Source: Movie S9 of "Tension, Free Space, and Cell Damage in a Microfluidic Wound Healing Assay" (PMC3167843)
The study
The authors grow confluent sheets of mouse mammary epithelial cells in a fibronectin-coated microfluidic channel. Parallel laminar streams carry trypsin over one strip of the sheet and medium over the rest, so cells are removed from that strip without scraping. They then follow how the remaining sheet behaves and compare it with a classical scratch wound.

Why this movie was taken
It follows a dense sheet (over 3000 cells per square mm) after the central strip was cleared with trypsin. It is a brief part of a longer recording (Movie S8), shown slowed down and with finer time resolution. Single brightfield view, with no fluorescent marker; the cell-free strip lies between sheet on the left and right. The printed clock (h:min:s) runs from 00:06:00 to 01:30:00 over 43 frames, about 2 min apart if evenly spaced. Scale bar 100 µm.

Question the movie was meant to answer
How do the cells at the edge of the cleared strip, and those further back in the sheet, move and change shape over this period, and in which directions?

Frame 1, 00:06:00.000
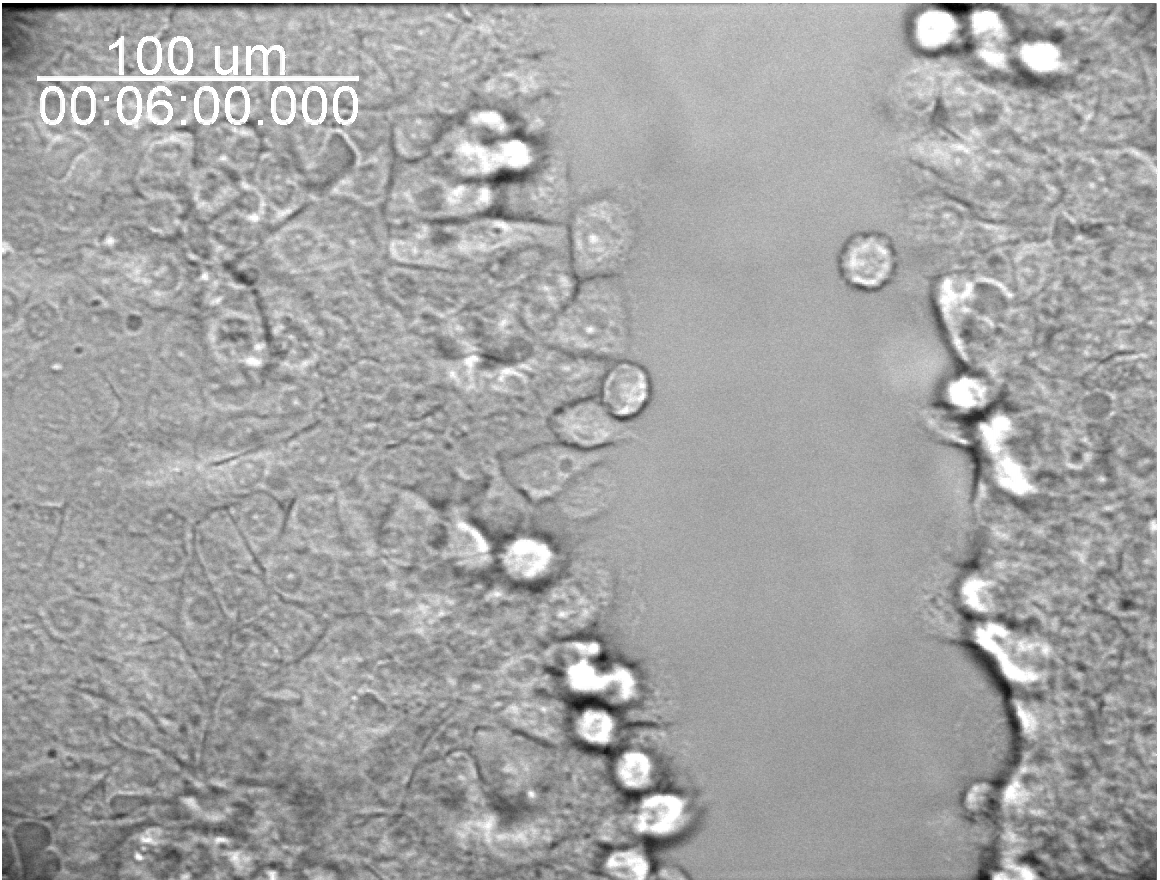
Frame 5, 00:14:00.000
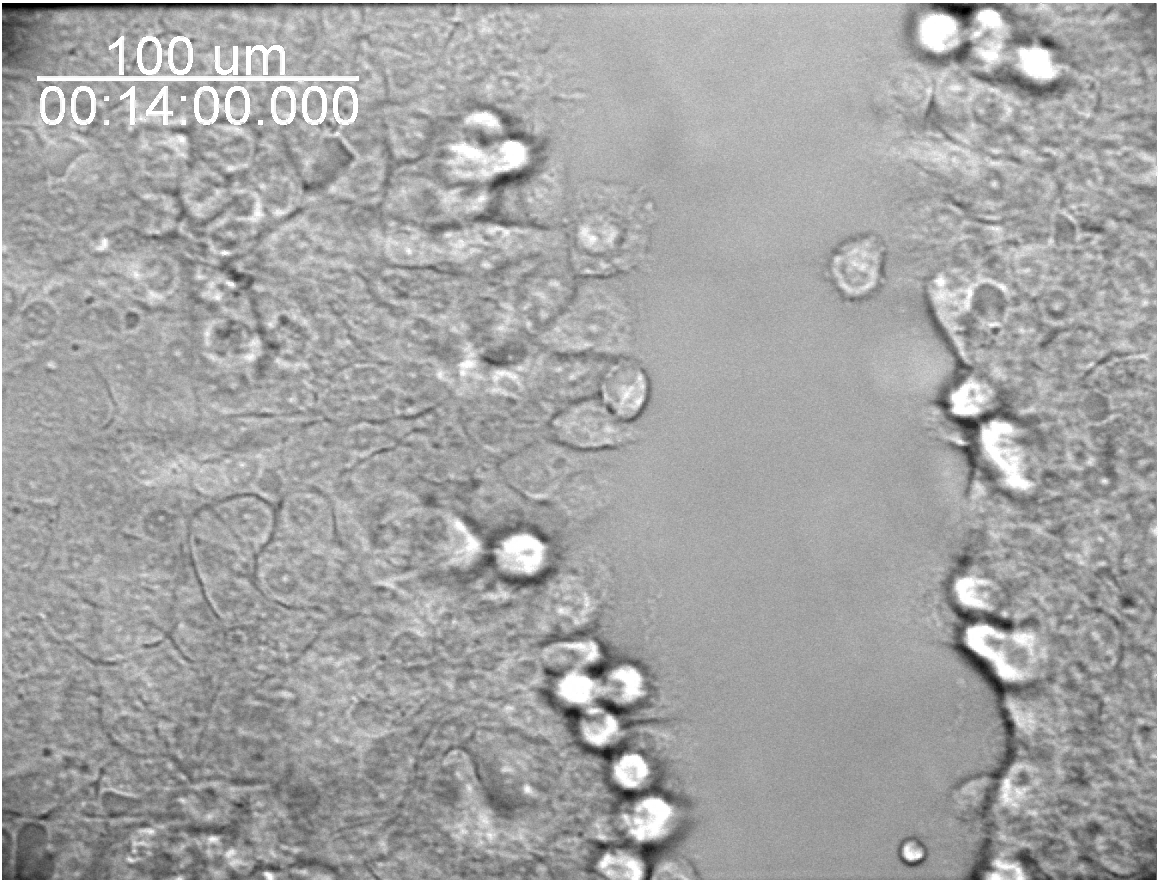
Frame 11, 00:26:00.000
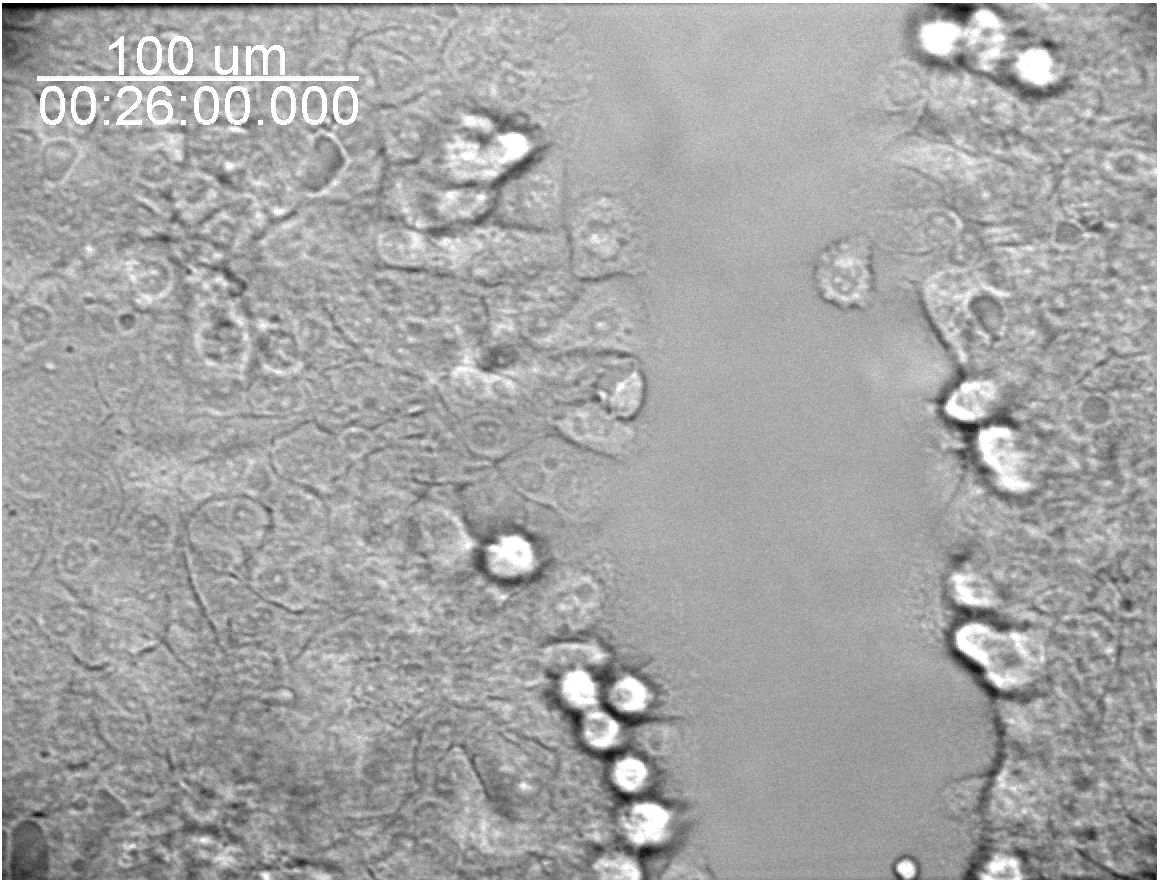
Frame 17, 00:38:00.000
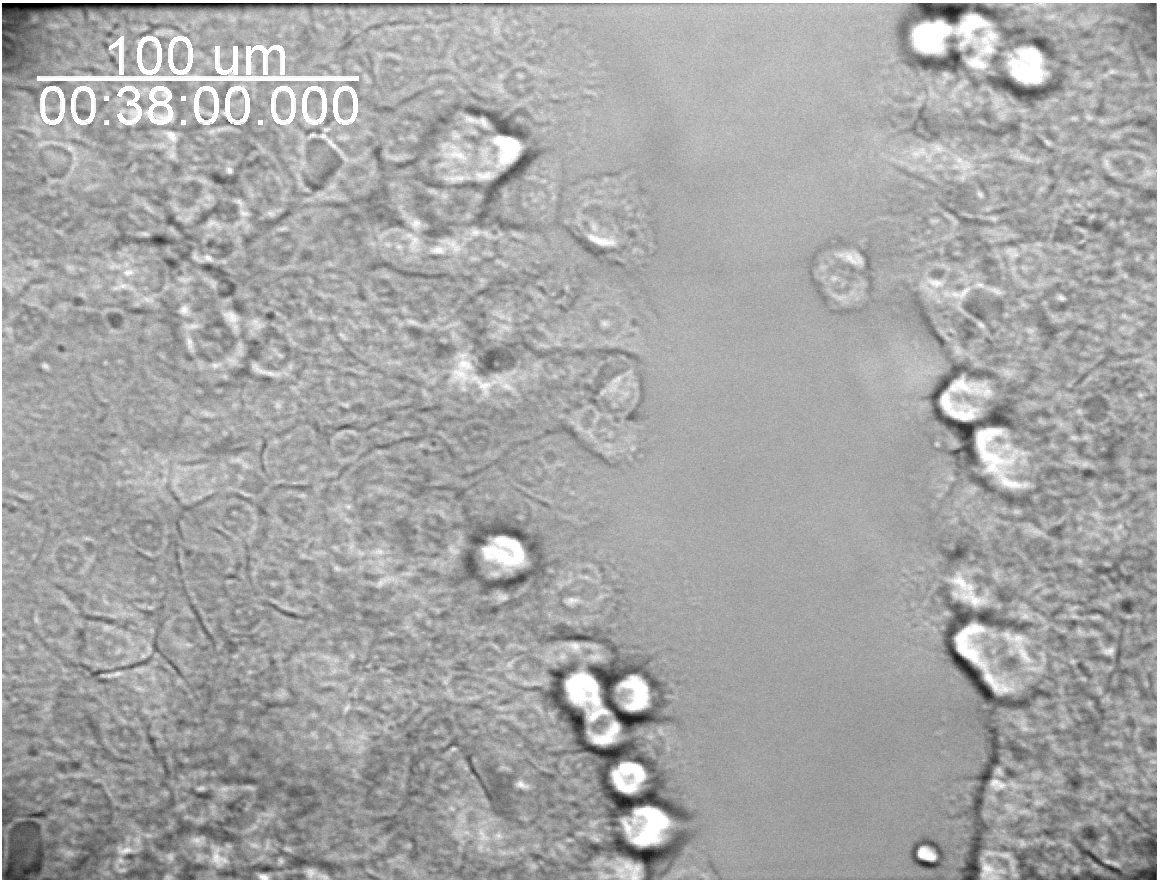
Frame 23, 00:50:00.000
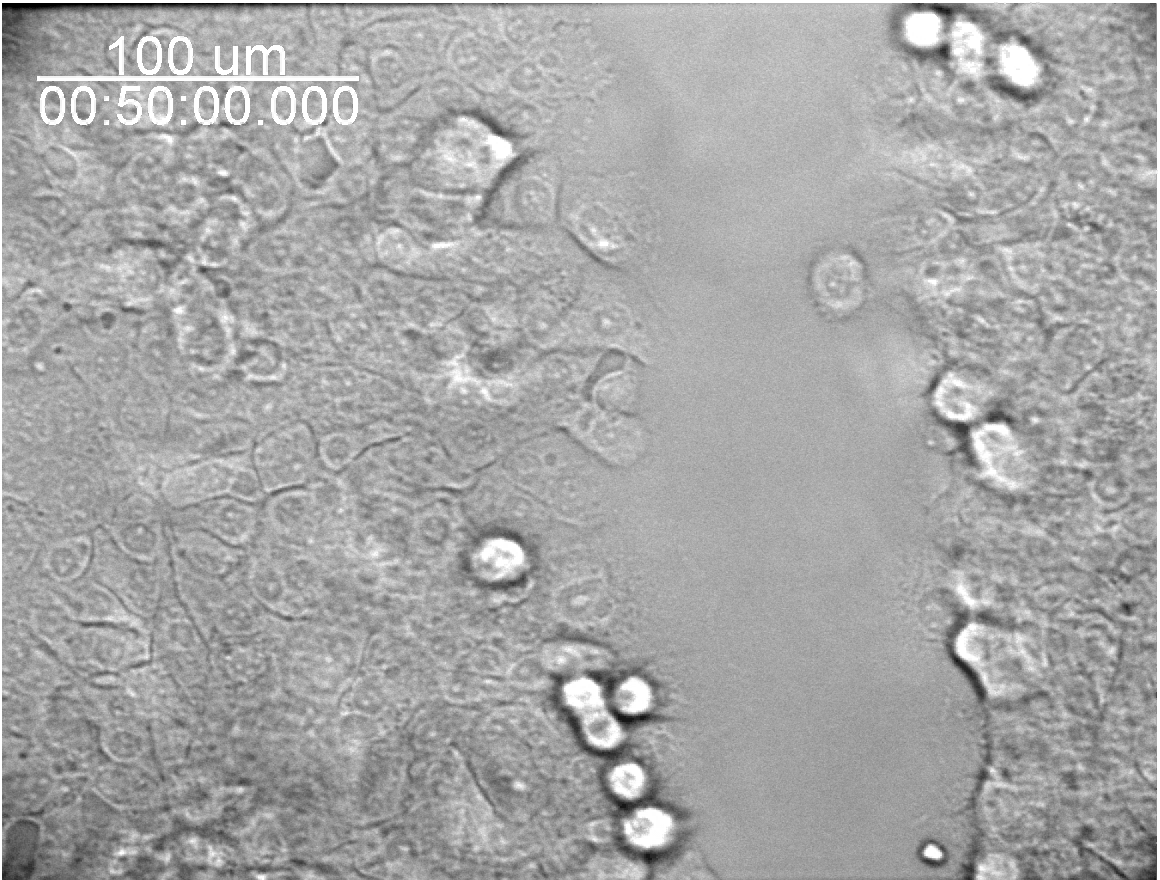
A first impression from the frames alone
Followers slide away from the cleared space, more with depth, while edge cells advance; the right sheet does not mirror this. Frames and notes: left followers move together away from the strip from the first minutes, most far back and least beside the edge. They slow after about 62 min and stop by about 90 min. Deep right cells stay put and left edge nuclei hold or advance, so stage drift does not explain it. Established: leaders towing a sheet should move followers toward the gap, and simple free-edge recoil should be largest at the edge. Inference: either contraction deeper in the left sheet draws tissue back, or cells behind the edge spread and push followers backward. The slow decay over about an hour resembles viscoelastic relaxation after trypsin or crowding relief. The one-sidedness may reflect different density, pre-stress or trypsin exposure on the two flanks.

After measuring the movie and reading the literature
Cells behind a cleared edge slide backward
In one crowded cell sheet with a freshly cleared strip, tissue behind the left edge slid about 10 micrometres away from the strip in 78 minutes while the edge itself roughly held its place; the authors had already named and mapped this backward slide, and whether it is truly one-sided cannot be proved because nothing fixed to the glass is visible.

What could not be tested comes first. Nothing visible is fixed to the glass. The faint pattern in the cleared strip stays with the camera when the stage jumps in Movie S8 (6 of 7 boxes), so it cannot show whether the stage drifted. Forces were not measured, and this is one specimen.

What is seen is strong. Over 78 minutes every left-hand window more than 50 µm behind the edge moved away from the strip (171 of 171; 43 of 43 without overlap). Movement grew from about 4 µm at 25-50 µm back to 10.6 µm at 100-130 µm. Two parts of the first reader's account need narrowing. Motion was not greatest farthest back: in 11 of 16 rows the far left moved less than the row's peak. Nor did the edge advance everywhere: 14 of 44 edge windows advanced, 17 held and 13 retreated.

On the right, 52 of 57 marginal windows moved toward the gap, and 34 of 40 deeper windows stayed within 2 µm. Two results do not depend on drift: the deep flanks moved apart by 8.8 µm, and both margins stretched, by 9% on the left and 13% on the right. One-sidedness does depend on it. A 5 µm drift would make the deep flanks mirror images. I think that unlikely, because the deep right stays still while the left slows, but some common vertical motion was present. The flow stops near 90 minutes, and the longer movie of the same specimen shows no comparable later episode.

Its cause is untested. Marginal spreading could push, deeper tension could pull, or slow recoil could continue behind a re-anchored edge. The acute recoil in Movie S2 is greatest near the edge at intermediate density, unlike this flow, but its dense panel is less clean. The slowing fits a line as well as an exponential.

The finding belongs to the authors. They title the movies "Retrograde Flow" and note the left side, plot left-hand vectors for this sample in Fig S5B, show stronger backward flow deep in another sample in Fig S6B, and discuss spreading and opposing tension. I did not find the depth curve, the stopping time or the right flank there. Papers on backward-travelling waves describe a signal moving back, not this retreat. What is left as new is a comparison of two flanks in a single specimen, so I score it low.

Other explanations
1) Uniform stage drift: excluded for the flank separation and stretching; NOT excluded for one-sidedness. A drift of -5.0 µm would make the deep flanks mirror images, and 1-2 µm common vertical motion shows some drift is plausible. Against: the deep right stays near zero (each 2-min step <=0.16 µm) while left speed decays, so drift would have to cancel its retreat step by step, and the far left moves under 1 µm net in the next 80 min. Left with 0.25.
2) Refocus or matching error: 0.03; synthetic control passes, S8 agrees, cell borders visibly shift.
3) Slow continuation of trypsin recoil with a re-anchored edge: 0.3. Acute recoil in S2 intermediate panel falls with depth (1.65 to 0.18 µm), unlike S9; the high-density panel is less clean: its near-edge windows reverse sign (to -1.8 µm), and only beyond them does it fall (2.2 to 1.0 µm). A decay alone is not diagnostic; a line fits as well.
4) Deeper contraction pulling: 0.35. No forces measured.
5) Different density or trypsin dose on the flanks: not measured; nuclei could not be counted reliably.

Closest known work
Nearest: PMC3167843, the source (opened): same specimen, same backward flow, same method. Left as new: only the numbers against depth and time, and the right-flank comparison. PMC5990758 (opened at passages): MDCK expansion with backward-travelling velocity waves; reversal is described in the moving frame, some regions have negative velocity with divisions; I saw no sustained net retreat of followers. PMC4109844 (opened at passages): backward-travelling waves of stretch and coordination; the wave travels back, not the cells. PMC7498264 and PMC13290391: abstracts only.

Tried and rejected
Gap background as substrate reference: a check was mixed, and one larger box in a check followed the sheet (0.62 versus 0.12 at zero), probably because it included cell edges or halo; cleaner boxes stayed with the camera in 6 of 7. Equal stretch on both flanks, claimed in my first draft: dropped, right is larger. S4 and S10 as negative controls: no drift reference. Exponential decay as proof of viscoelasticity: a line fits equally. Density by nuclear count: not resolvable by eye. Automatic edge tracing: noisy, and in two of five left bands the front moved slightly back, so not used for numbers.

